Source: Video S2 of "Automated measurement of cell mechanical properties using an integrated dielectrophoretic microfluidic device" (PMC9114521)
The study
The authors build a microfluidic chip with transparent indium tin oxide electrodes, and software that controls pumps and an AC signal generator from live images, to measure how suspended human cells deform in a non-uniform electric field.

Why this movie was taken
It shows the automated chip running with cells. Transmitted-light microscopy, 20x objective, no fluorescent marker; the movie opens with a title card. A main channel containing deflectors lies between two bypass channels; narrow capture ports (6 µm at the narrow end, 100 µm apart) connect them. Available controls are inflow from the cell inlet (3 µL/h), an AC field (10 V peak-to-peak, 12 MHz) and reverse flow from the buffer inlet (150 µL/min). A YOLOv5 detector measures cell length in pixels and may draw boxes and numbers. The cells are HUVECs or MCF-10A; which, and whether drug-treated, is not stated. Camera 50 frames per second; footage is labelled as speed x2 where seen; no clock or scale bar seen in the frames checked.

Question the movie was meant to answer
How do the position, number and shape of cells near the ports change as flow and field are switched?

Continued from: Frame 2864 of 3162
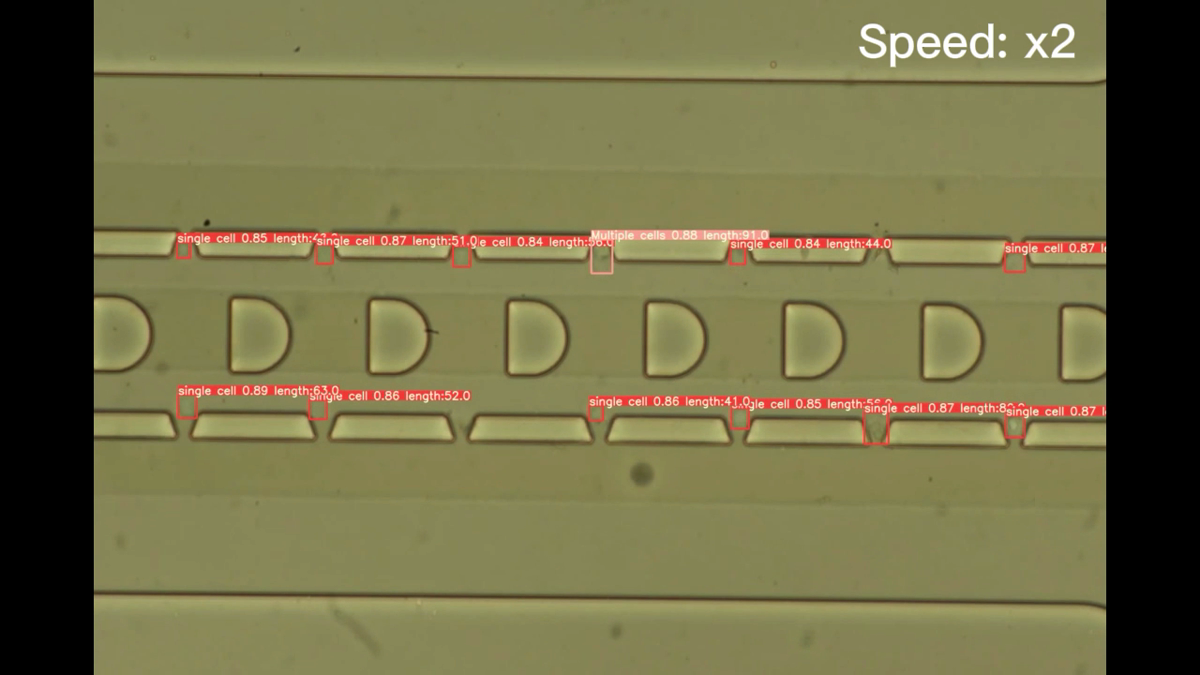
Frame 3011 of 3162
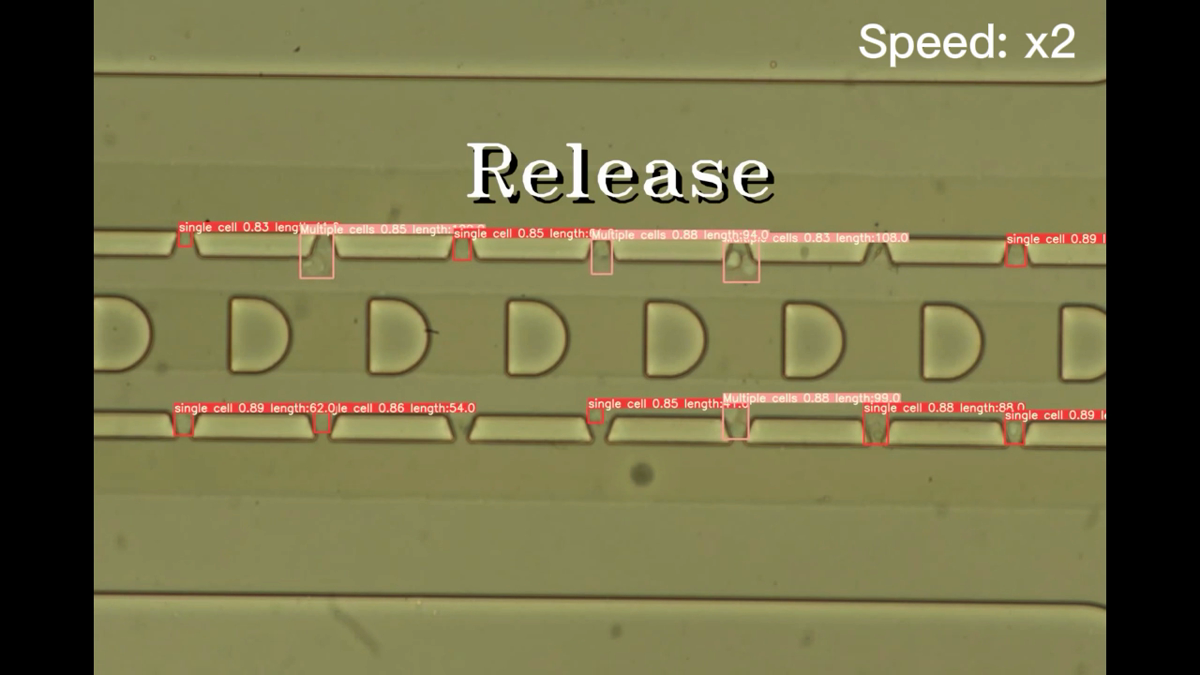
Inward flow has almost certainly resumed: the captives finish sliding back into the narrow ends while new cells join them. The most downstream captive on the sparser side moves from mouth to taper almost without shortening (63 to 62), so its return is mainly a change of seat. Its neighbour dips from 52 to 48, then holds at 53–54. Such a brief shortening and re-lengthening suggests cortical rounding followed by squeezing into the funnel. Opposite, the two cells that had lengthened during stretch read 48 and 52 soon after the return, so their gain was reversible; recoil fits, but the change of seat happens at the same time. The small survivor also reseats, staying at 41–42.

Three occupied ports become "multiple cells" in turn, first beside the granular body (about 99), then two opposite (about 108 and 124). Newcomers stacking behind captives explain these lengths, so I underestimated how well filled ports attract cells.

The granular body rises from the low 80s to 88 as inflow resumes, weakening my suggestion that its earlier small rise was field-driven. The release caption has appeared, but no cell has yet moved outward, so reverse flow has probably not taken hold.

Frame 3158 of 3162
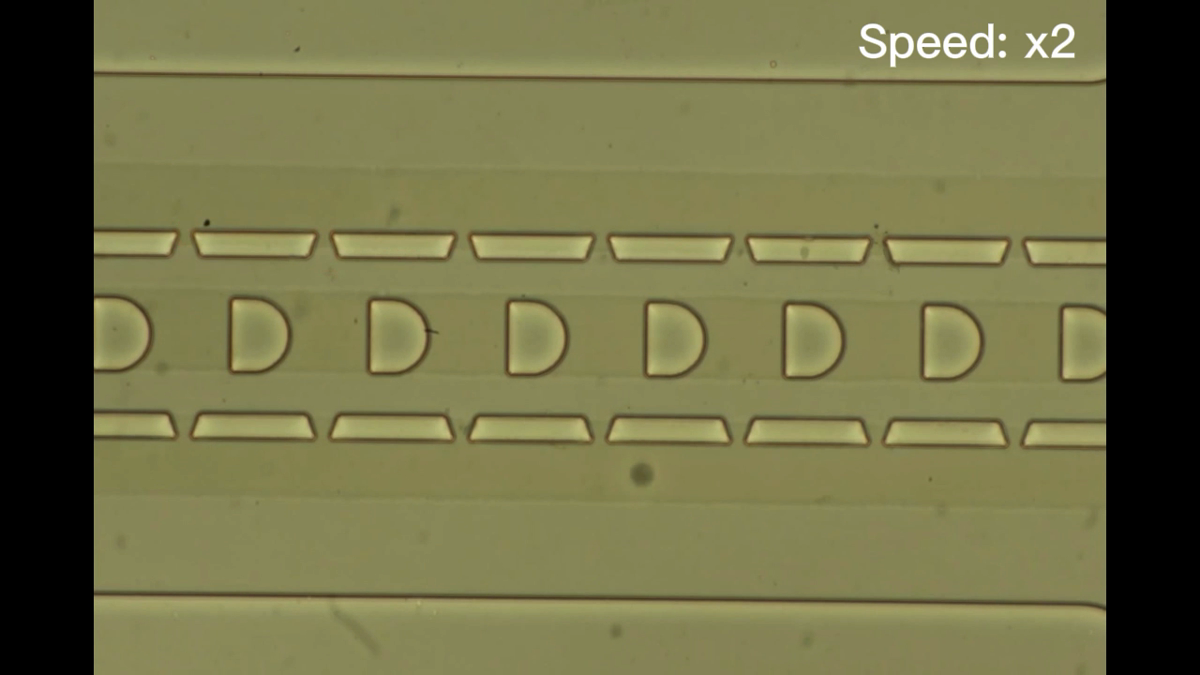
Reverse flow now takes hold and sweeps the cells back into the main channel. The opposing drag soon exceeds wedging and adhesion for most of them, again clearing ports nearest the inlet first: the sparser side empties completely, including the granular body and the newly stacked group, while one rounded cell at 47 is caught loose in the channel. Opposite, a multicell port sheds its outer members and leaves one cell near the mouth.

That cell holds at 44–47. The small cell that survived the first release, in the most downstream visible port, moves out to its mouth at about 38, then slides back into the narrow end and climbs to 43–44. Its return means the strong outward flow there was brief and weak inward flow or leak followed, so funnel confinement probably lengthens it, with the field off. It repeats its behaviour in the first release. Both cells finally vanish together and their ports are clear, suggesting a flow surge, though a cut is possible.

Over two cycles, reversible capture and the outward shift during stretch are clear. Field-driven elongation remains small and hard to separate from confinement, reseating and repacking; the best case is one cell that rounded and then lengthened by about 15% at its mouth.

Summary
Suspended human cells are carried by slow inflow into tapered ports, where pressure, wall contact and the resistance of cortex and cytoplasm set their position and shape. Times are frame numbers, since no clock is shown. The ports hold no cells at 64, two by 218, and most of one side by 841. Captives reach temporary standoffs with pressure, but many are squeezed through the outlet, some in view as an hourglass with a lobe in the bypass (613, 1123, 1987, 2209). From about 1279, under the first stretch step, captives shift toward the main channel and loose cells stop crossing it; through 1597 one lengthens slightly. They slide back before release, and reverse flow clears nearly all by 1926, those nearest the inlet tending to go first; one small cell moves but is not carried off. The second cycle refills the ports (1926–2556), with more escapes (1987, 2197, 2209). The outward shift repeats from about 2563, the return runs from about 2864 to 3011, and reverse flow empties the visible ports by 3158. Lengths mix deformation, confinement, stacking and detector flicker.

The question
Partly answered. Position and number respond clearly: inflow fills the ports (218–1002, 1996–2388), the stretch step moves captives outward (1279–1297, 2563–2713), they return before release (1603–1693, 2864–3011), and reverse flow clears them (1699–1753, 3019–3157). Shape is answered less well. Some seated cells lengthen under inflow without a field label, most strongly while being extruded (up to 79 near 2209). During the stretch steps a few single cells lengthen: 59 to 63–65 by 1597, without recoil afterwards; 48 to 55–56 by 2707, falling to 48 after the return; 55 to 58–59 by 2864. Others barely change or shorten. The second of these is the best candidate for reversible field stretch, because the cell kept its seat while lengthening. The absence of loose cells during both holds suggests inflow is then stopped or greatly slowed, but the movie does not show exactly when field and flow switch, so dielectrophoresis and reduced pressure cannot be fully separated.

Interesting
1. Captives differ in how they yield: some creep before loss (493, 1123), whereas others pass within a few frames (661–667) or after a short stay (2197). In the companion bead movie, no captured bead is lost from the 19 ports checked before release in either cycle, so passage probably needs deformable bodies, although bead size relative to the outlet is not given. Variation among cells could reflect size, cortical tension or nuclear stiffness. The variation is clear; its cause is uncertain. Test by measuring size before capture, labelling nuclei, and loading at fixed pressure with or without blebbistatin or latrunculin.

2. Cells stick to each other and apparently to deflectors: a cluster persists from about 1002 until the first release, and a pair arrives together around 2161. Residual cadherin junctions, incomplete dissociation or sticky DNA from dead cells could explain this. Clustering is clear; the mechanism is a guess. Test with calcium chelation, cadherin blocking, DNase and a viability dye.

3. A small cell in the most downstream visible port survives the first release, although it moves out to its mouth and back at least twice (1699–1723, 1795–1807), and does the same early in the second release (3019–3061) before vanishing by 3157. Weaker or shorter reverse flow far from the inlet would explain this better than adhesion. I am confident of its movement, not of the cause. Test with tracer beads to map reverse flow at each port, passivated walls and longer reverse pulses.

